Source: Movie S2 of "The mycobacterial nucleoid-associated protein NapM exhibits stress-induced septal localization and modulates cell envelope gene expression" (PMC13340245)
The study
The authors examine NapM, a protein first described as nucleoid-associated (DNA-binding), in Mycobacterium smegmatis. They delete, overproduce or fluorescently tag it and look at growth, gene expression, cell envelope lipids and its position in cells with and without stress.

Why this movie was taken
To follow NapM in live cells exposed to ethambutol (EMB), an antibiotic that blocks arabinan synthesis in the cell envelope. The strain (NapM-mNeonGreen↑) carries napM-mNeonGreen at the native locus plus an extra inducible copy, giving a stronger signal. The single panel appears to show mNeonGreen fluorescence in greyscale; brightness reports NapM-mNeonGreen. Cells grow in a microfluidic chamber at 37°C, get EMB for 6 h, then drug-free medium. One image every 10 min; the printed clock runs from 0 to 590 min. It is not stated where on this clock the drug is added or removed. Scale bar 1 µm. Yellow arrows are the authors' annotations.

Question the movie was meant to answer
Where in the cell is NapM-mNeonGreen, and does its distribution or brightness change over time in cells treated with ethambutol and then washed?

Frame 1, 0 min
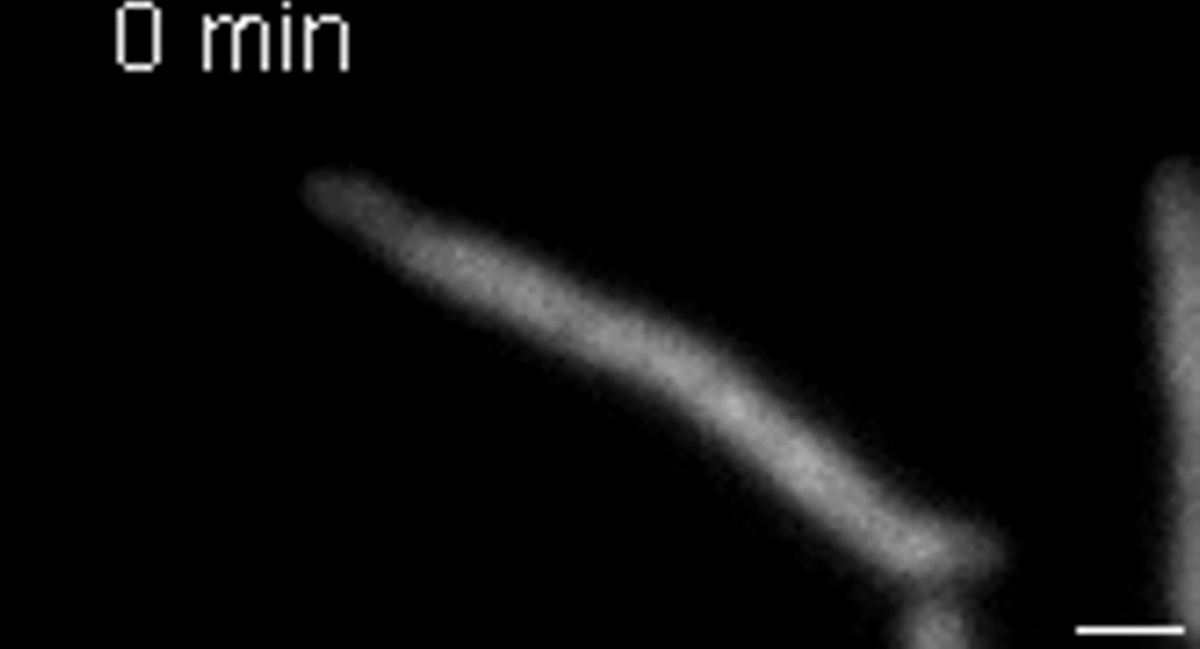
Mycobacterium smegmatis is a rod that elongates by inserting new envelope near its poles. Its wall layers peptidoglycan, arabinogalactan and mycolic acids, and the arabinan links the inner wall to the outer mycolate layer. Ethambutol blocks the Emb arabinosyltransferases that build this arabinan, so in other work it weakens the envelope and hinders polar growth. NapM was first described as a DNA-binding protein, which predicts that it should sit with the nucleoid. The experiment asks whether it stays there, relocates or changes in amount as cells meet the drug and are then released from it.

For now, NapM-mNeonGreen fills most of the cell, a gently bent rod about 7 µm long, in a continuous, slightly mottled band without distinct foci or an outline along the envelope. The signal drops at both ends, most clearly at the pole away from the touching neighbour. This fits protein held on a nucleoid that stops short of the poles, but a thinner or slightly out-of-focus tip would also look dimmer, and no DNA stain separates these. The extra gene copy may also add unbound protein that fills the cytoplasm. Whether the drug is already present is unknown, so this is only a starting reference.

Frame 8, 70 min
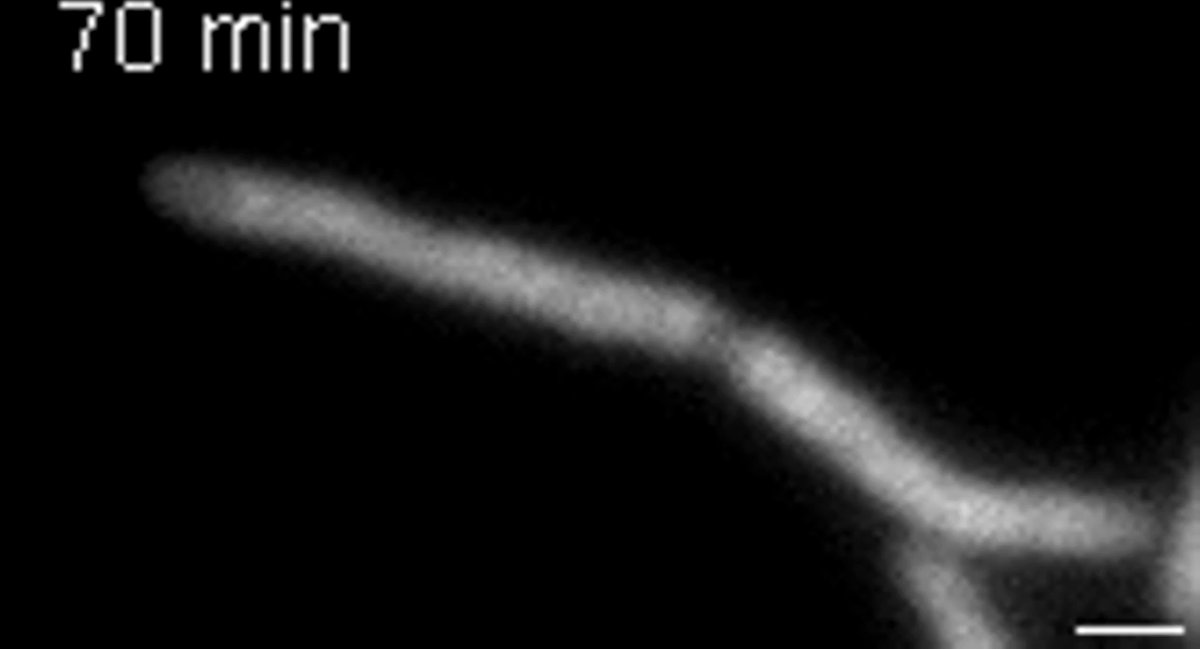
The cell is still growing by polar tip extension and has begun to split into two compartments. It lengthens from roughly 7.4 to 10 µm, and the stretch between the bend and the new gap barely changes while both ends extend, as expected when wall is inserted near the poles. The movie's "+ EMB" label appears at 30 min, so ethambutol has probably been present for about 40 min. Elongation is no slower after the label than before it, so the drug has not yet visibly limited the poles; wall already in place and arabinan already made may carry growth for a while.

NapM-mNeonGreen stays spread along the cell, but from about 50 min a narrow gap interrupts it near the middle and deepens by 70 min, leaving one compartment somewhat longer than the other. This is probably a division site, where a septum excludes protein or sister nucleoids have separated; without membrane or DNA markers, these cannot be told apart. The gap shows only 20 min after the drug label, so this division was probably prepared before exposure. The signal now reaches closer to both poles, so the earlier dim tips were not a fixed exclusion zone. Any brightening is slight, and no foci have formed.

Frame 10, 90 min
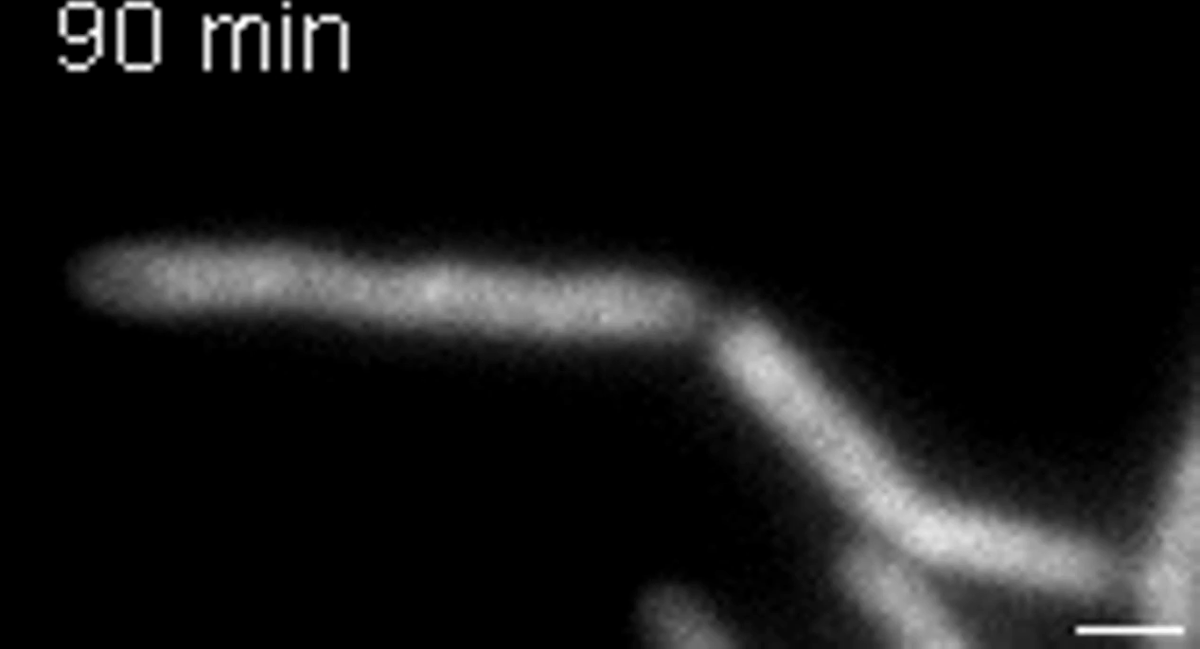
The two compartments are now behaving like separate daughter cells hinged at their shared end. The angle across the gap sharpens from about 25° to 40°, mostly by 80 min, while each rod keeps its own shape and the gap widens. A cell with a continuous, stiff wall should not fold so sharply at one point, so this favours a completed septum over nucleoid separation alone. In other work, M. smegmatis daughters separate when the outer wall over the septum fractures suddenly, leaving a V. Partial fracture probably explains this hinge, though pushing by neighbours or flow could add to the bending.

The longer daughter extends from about 5.5 to 5.9 µm, while its sister barely lengthens, so growth and division still show no clear ethambutol block.

NapM-mNeonGreen fills both daughters diffusely, somewhat brighter in the shorter one. A brighter patch in the longer daughter at 90 min is too faint and brief to call a focus.

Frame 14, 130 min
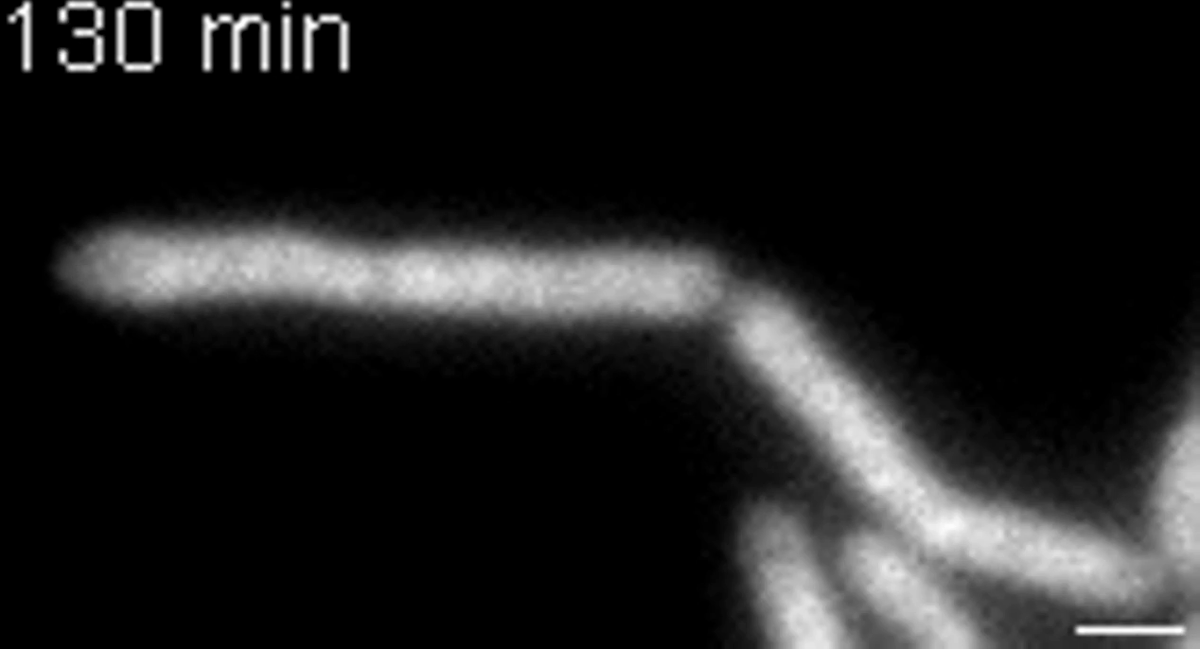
Polar growth is now slowing and the cells are starting to widen, which fits early ethambutol action about 100 min after the drug label. The longer daughter extends by only about 0.4 µm in 40 min, roughly half its earlier pace, while its sister gains at most about 0.5 µm. In other work, newborn mycobacterial poles pass through a slow phase after division (PMC6978421), but the longer daughter's free pole is an older one that was already growing, so a post-division pause explains its slowing less well than blocked arabinan synthesis does. The longer daughter's apparent width, steady near 0.6 µm until 90 min, reaches about 0.65 µm with equally sharp edges, so this is probably real widening rather than brightening or blur. The daughters stay joined at a hinge whose angle barely changes.

NapM-mNeonGreen rises gradually in both, most in the longer daughter, which nearly catches up with its sister. Neighbouring cells also brighten, so the cause is shared. Stress-driven synthesis is possible, since ethambutol induces napM in M. tuberculosis (PMC6377630), but the inducible copy, less dilution as growth slows and the greater depth of a thicker cell could all contribute. The protein remains diffuse and mottled, with no lasting focus or envelope outline.

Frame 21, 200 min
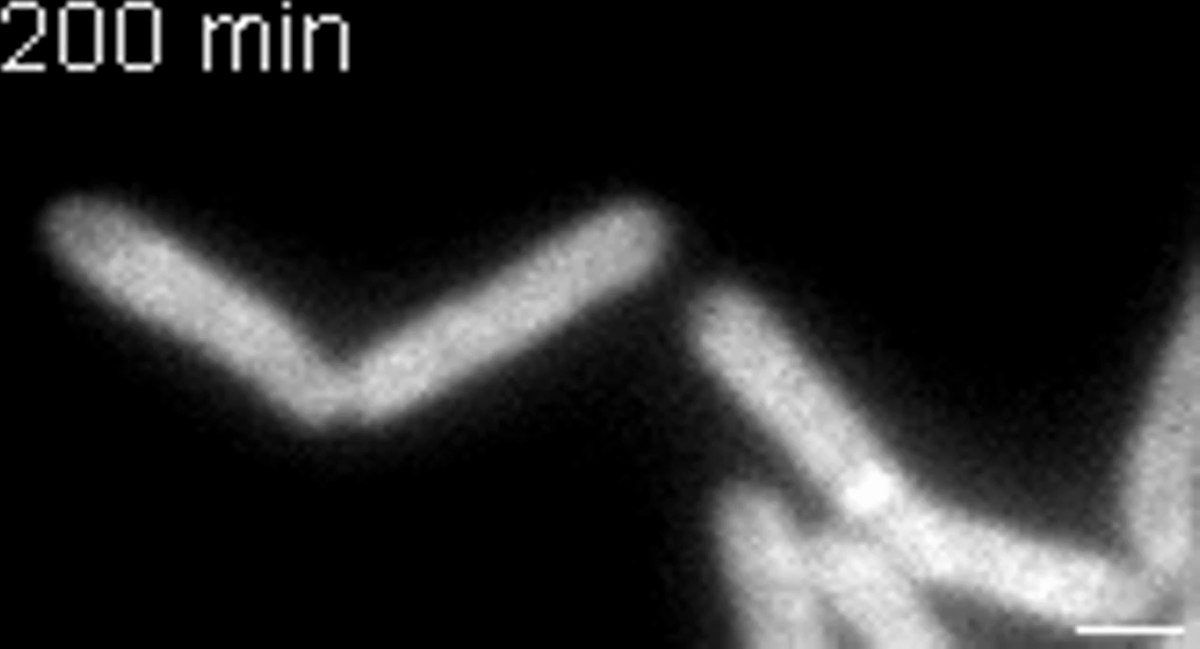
Division continues although elongation has almost stalled, and NapM-mNeonGreen now gathers at the division site. In the longer daughter, a focus stands out at mid-cell by 160 min and stays until 190 min. By 200 min the cell has folded sharply at that same point and the focus is gone. This is probably V-snapping of a finished septum. The link to its sister also appears to have opened. The sister gains its own focus by 180 min, near mid-cell beside its bend, and still holds it unsnapped, so it probably divides later.

An inert aggregate should not vanish at separation, so transient NapM recruitment to the septum, or to DNA nearby, is likelier. The first division, begun within 20 min of the drug label, showed a gap without a focus, which hints at a changed state but does not prove a drug effect. The longer daughter gained only about 0.2–0.3 µm in length over 60–70 min, yet its rod widened from about 0.65 to nearly 0.8 µm, so wall expansion has shifted from the poles to girth. In Corynebacterium, ethambutol blocks polar wall synthesis and rounds the cells while septa still form (PMC5296602), so this pattern strengthens the case for drug action. Elsewhere NapM remains diffuse.

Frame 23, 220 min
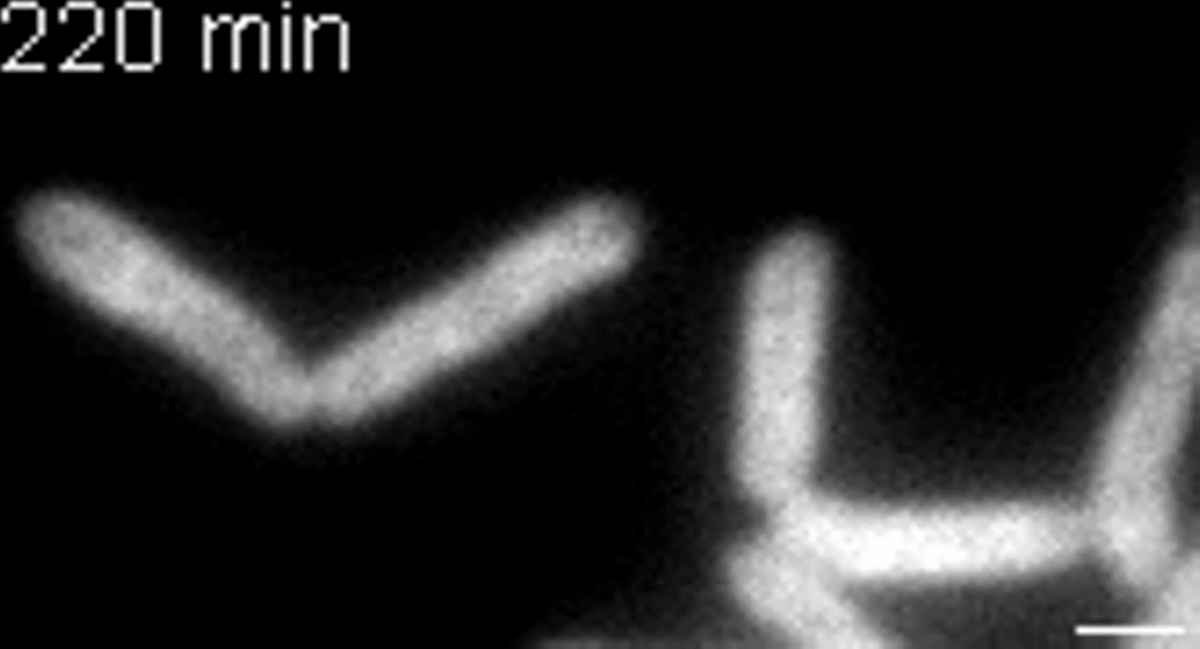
The sister cell now divides as predicted, and its NapM focus disappears at separation. The focus stays at the fold through 210 min, when the bend is still about 30°. By 220 min the cell has snapped there to about 90°, and neither new end keeps a focus. Such a fast change fits sudden fracture of the outer wall over a finished septum. This second loss strengthens the case for NapM recruitment to the septum or nearby DNA, released around daughter separation, although tilting out of focus could also hide a spot.

The daughter among the neighbours is now clearly brighter. It was already somewhat brighter before the snap, so the compartments were probably sealed by then, and inheriting the focus need not explain the difference; overlapping light may add to it.

The swing leaves an open space between the original sisters, confirming they have parted. The first snapped pair barely lengthens and keeps its angle, with NapM diffuse, consistent with blocked polar growth while division finishes.

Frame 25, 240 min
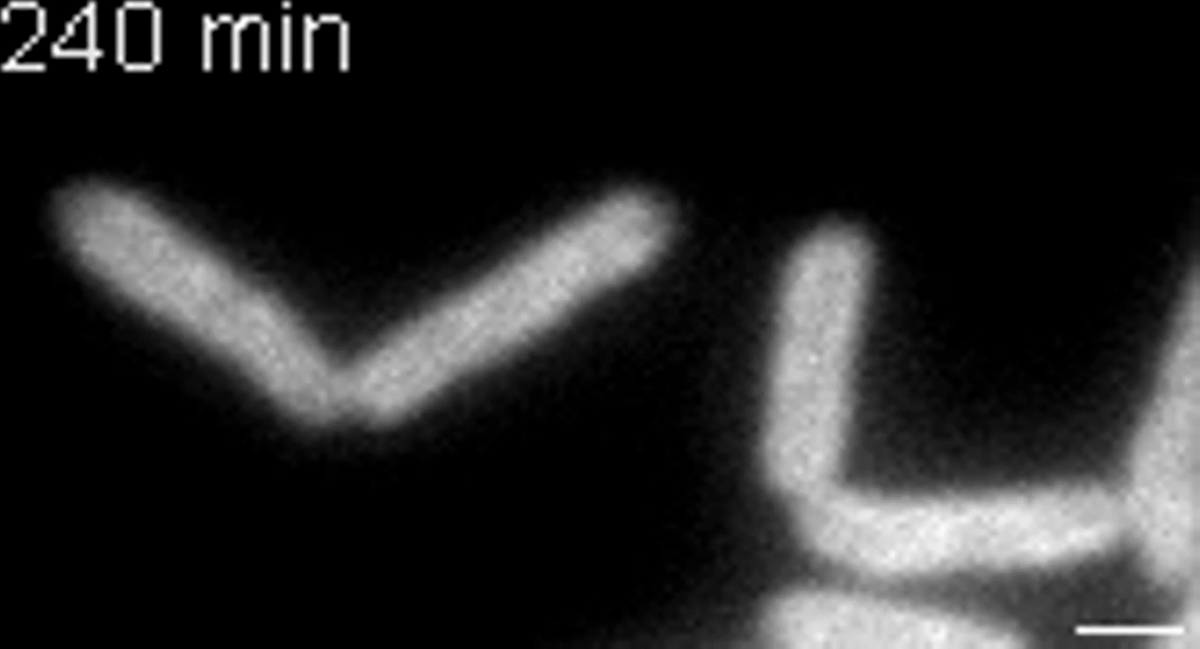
The four daughters are now in a near-standstill: they neither lengthen measurably nor start a new division. The first snapped pair stays about 3.3 µm per cell, with the same V, and the upright daughter of the second pair stays near 2.6 µm. In untreated M. smegmatis, 20 minutes would normally give visible polar extension, so this fits blocked arabinan supply at the poles, although a pause after division would look similar over so short a time. The earlier widening has also levelled off: the outer cell of the first pair holds at about 0.85 µm, nearly half again its width before the slowdown. The cells show no local bulging or leakage of NapM-mNeonGreen, so the thickened rods hold without obvious lysis.

NapM is diffuse in all four, and neither snapped site regains its focus, which supports recruitment that ends with separation.

Both daughters of the second pair dim by a similar fraction, so the lower one stays about a fifth brighter even after the neighbour crowding its new end moves away by 230 min. Overlapping light from that neighbour therefore does not explain the difference. Unequal NapM inheritance through an already sealed septum is more plausible, though cell thickness or focal height could also separate them. The second pair still touches at its hinge.

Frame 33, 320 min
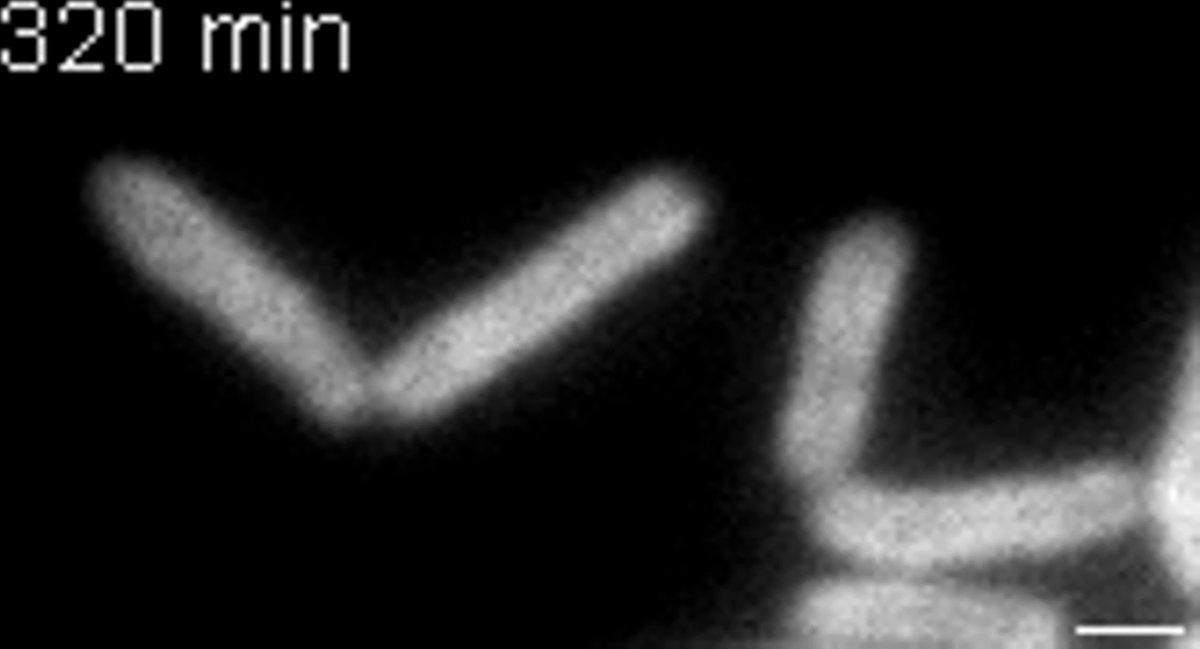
The four daughters remain arrested, and the arrest is now long enough to look like a sustained block on polar growth. Over 80 minutes each gains at most about 0.1 µm, within measuring error, whereas untreated M. smegmatis would typically add close to 1 µm per cell. A short pause after division is therefore a weaker explanation, and ethambutol starving the poles of arabinan a stronger one. No new septum or snap appears, so the earlier burst was probably division already under way, running to completion without growth to support another round. The cells neither swell nor lose their contents, and the joined pairs pivot only slightly.

NapM-mNeonGreen stays diffuse without a lasting focus, as expected if recruitment accompanies division. It dims slightly in the second pair and the neighbour below. Without dilution by growth, continued synthesis should raise the signal, so production has probably slowed or is matched by turnover or photobleaching; a small focus change could also contribute.

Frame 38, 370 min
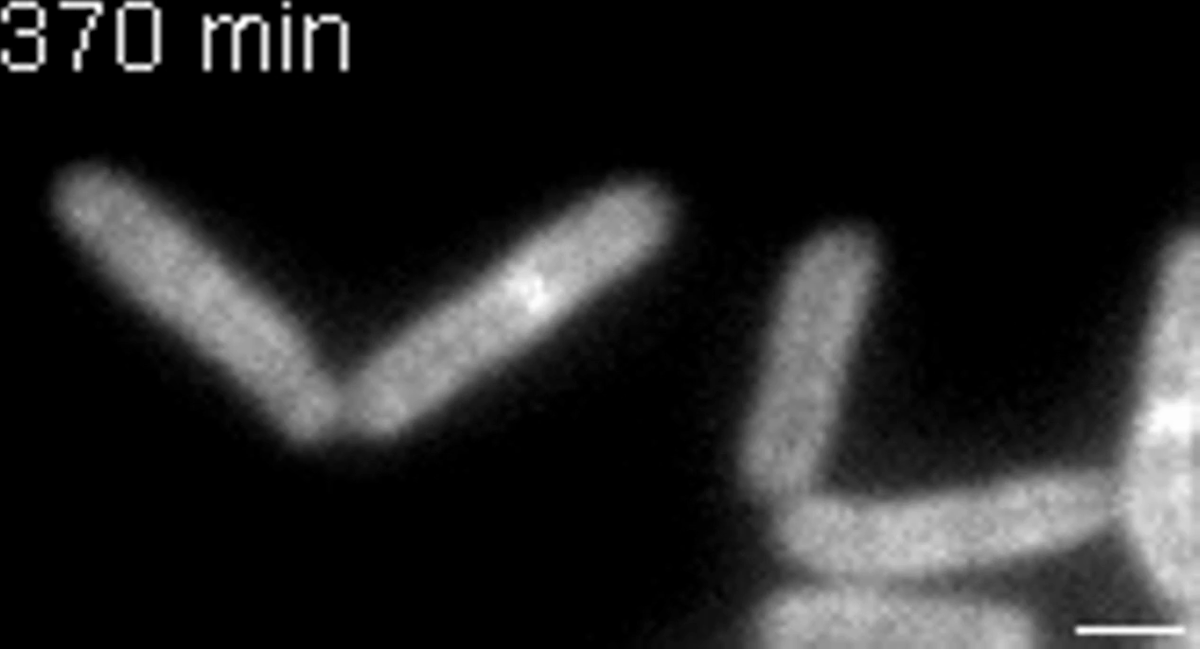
NapM is again gathering at probable division sites, although the cells still show no measurable elongation. In the first snapped pair, the daughter facing the second pair develops a faint mid-cell patch at 350 min. It persists through 360 min, where the authors mark it, and sharpens into a bright spot by 370 min, slightly nearer the free pole. The large neighbour beside the second pair gains a similar bright patch by 360 min. The other daughters stay diffuse, so a general focus change or rise in NapM cannot explain this.

The gradual build-up resembles the foci that preceded both snaps, so septum assembly is the likeliest cause, with polar growth blocked but septation still possible. I earlier suggested that cells without growth could not support another round; that now looks doubtful. There is no gap or fold yet, so local DNA condensation or aggregation remains possible. Ethambutol has been present for more than five hours by the movie's label and no washout has been marked, so release from the drug is not a likely trigger.

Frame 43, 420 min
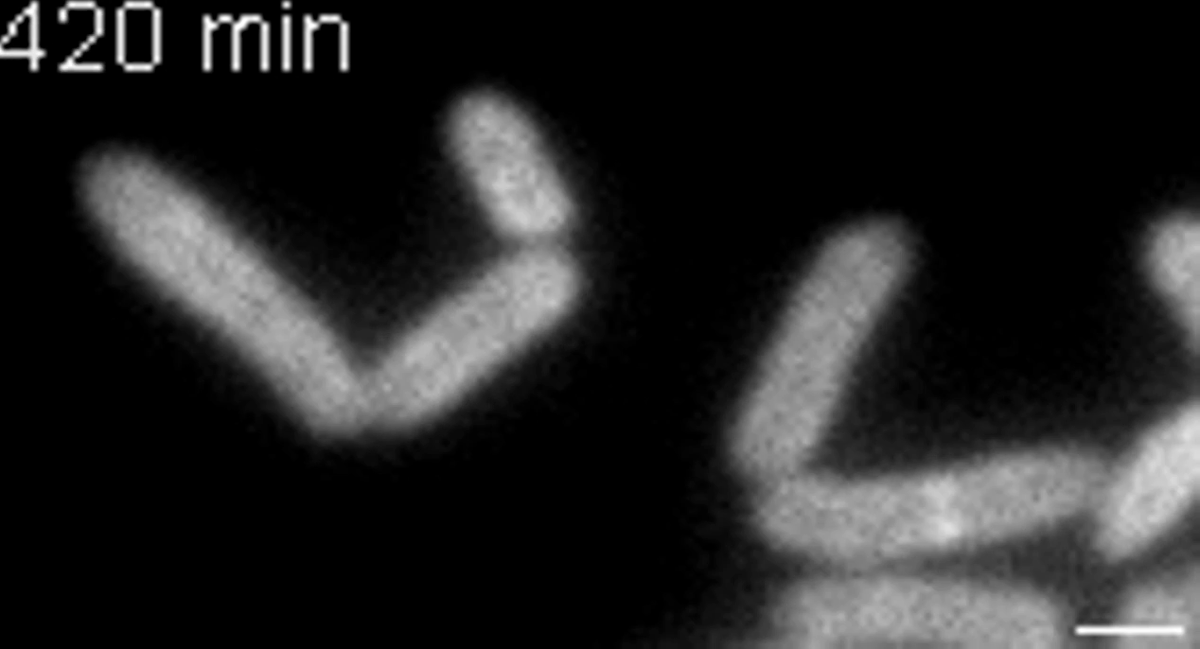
The arrested cells keep dividing without elongating, so each division yields shorter cells. The marked daughter holds its NapM focus through 390 min, then snaps by 420 min into unequal cells of about 1.4 and 2.3 µm, with no real gain in total length. The large neighbour, also with a focus, snaps by 390 min. These outcomes support septation as the cause of the foci and weaken the aggregation idea.

NapM leaves the site before the cell folds: by 400 min the focus is gone and the compartment toward the free pole is brighter, with an edge near the old focus. Release therefore precedes wall fracture here, an order the first two snaps were too fast to show. The step suggests a closed septum, perhaps with released NapM trapped on one side; no neighbour overlaps it, though tilt or a focus shift could contribute, since the attached sister also brightens in that frame. The difference has mostly faded by 420 min.

In the second pair, the lower daughter builds a NapM band from 400 min. It spans the cell width, as a septum would, and probably predicts the next snap.

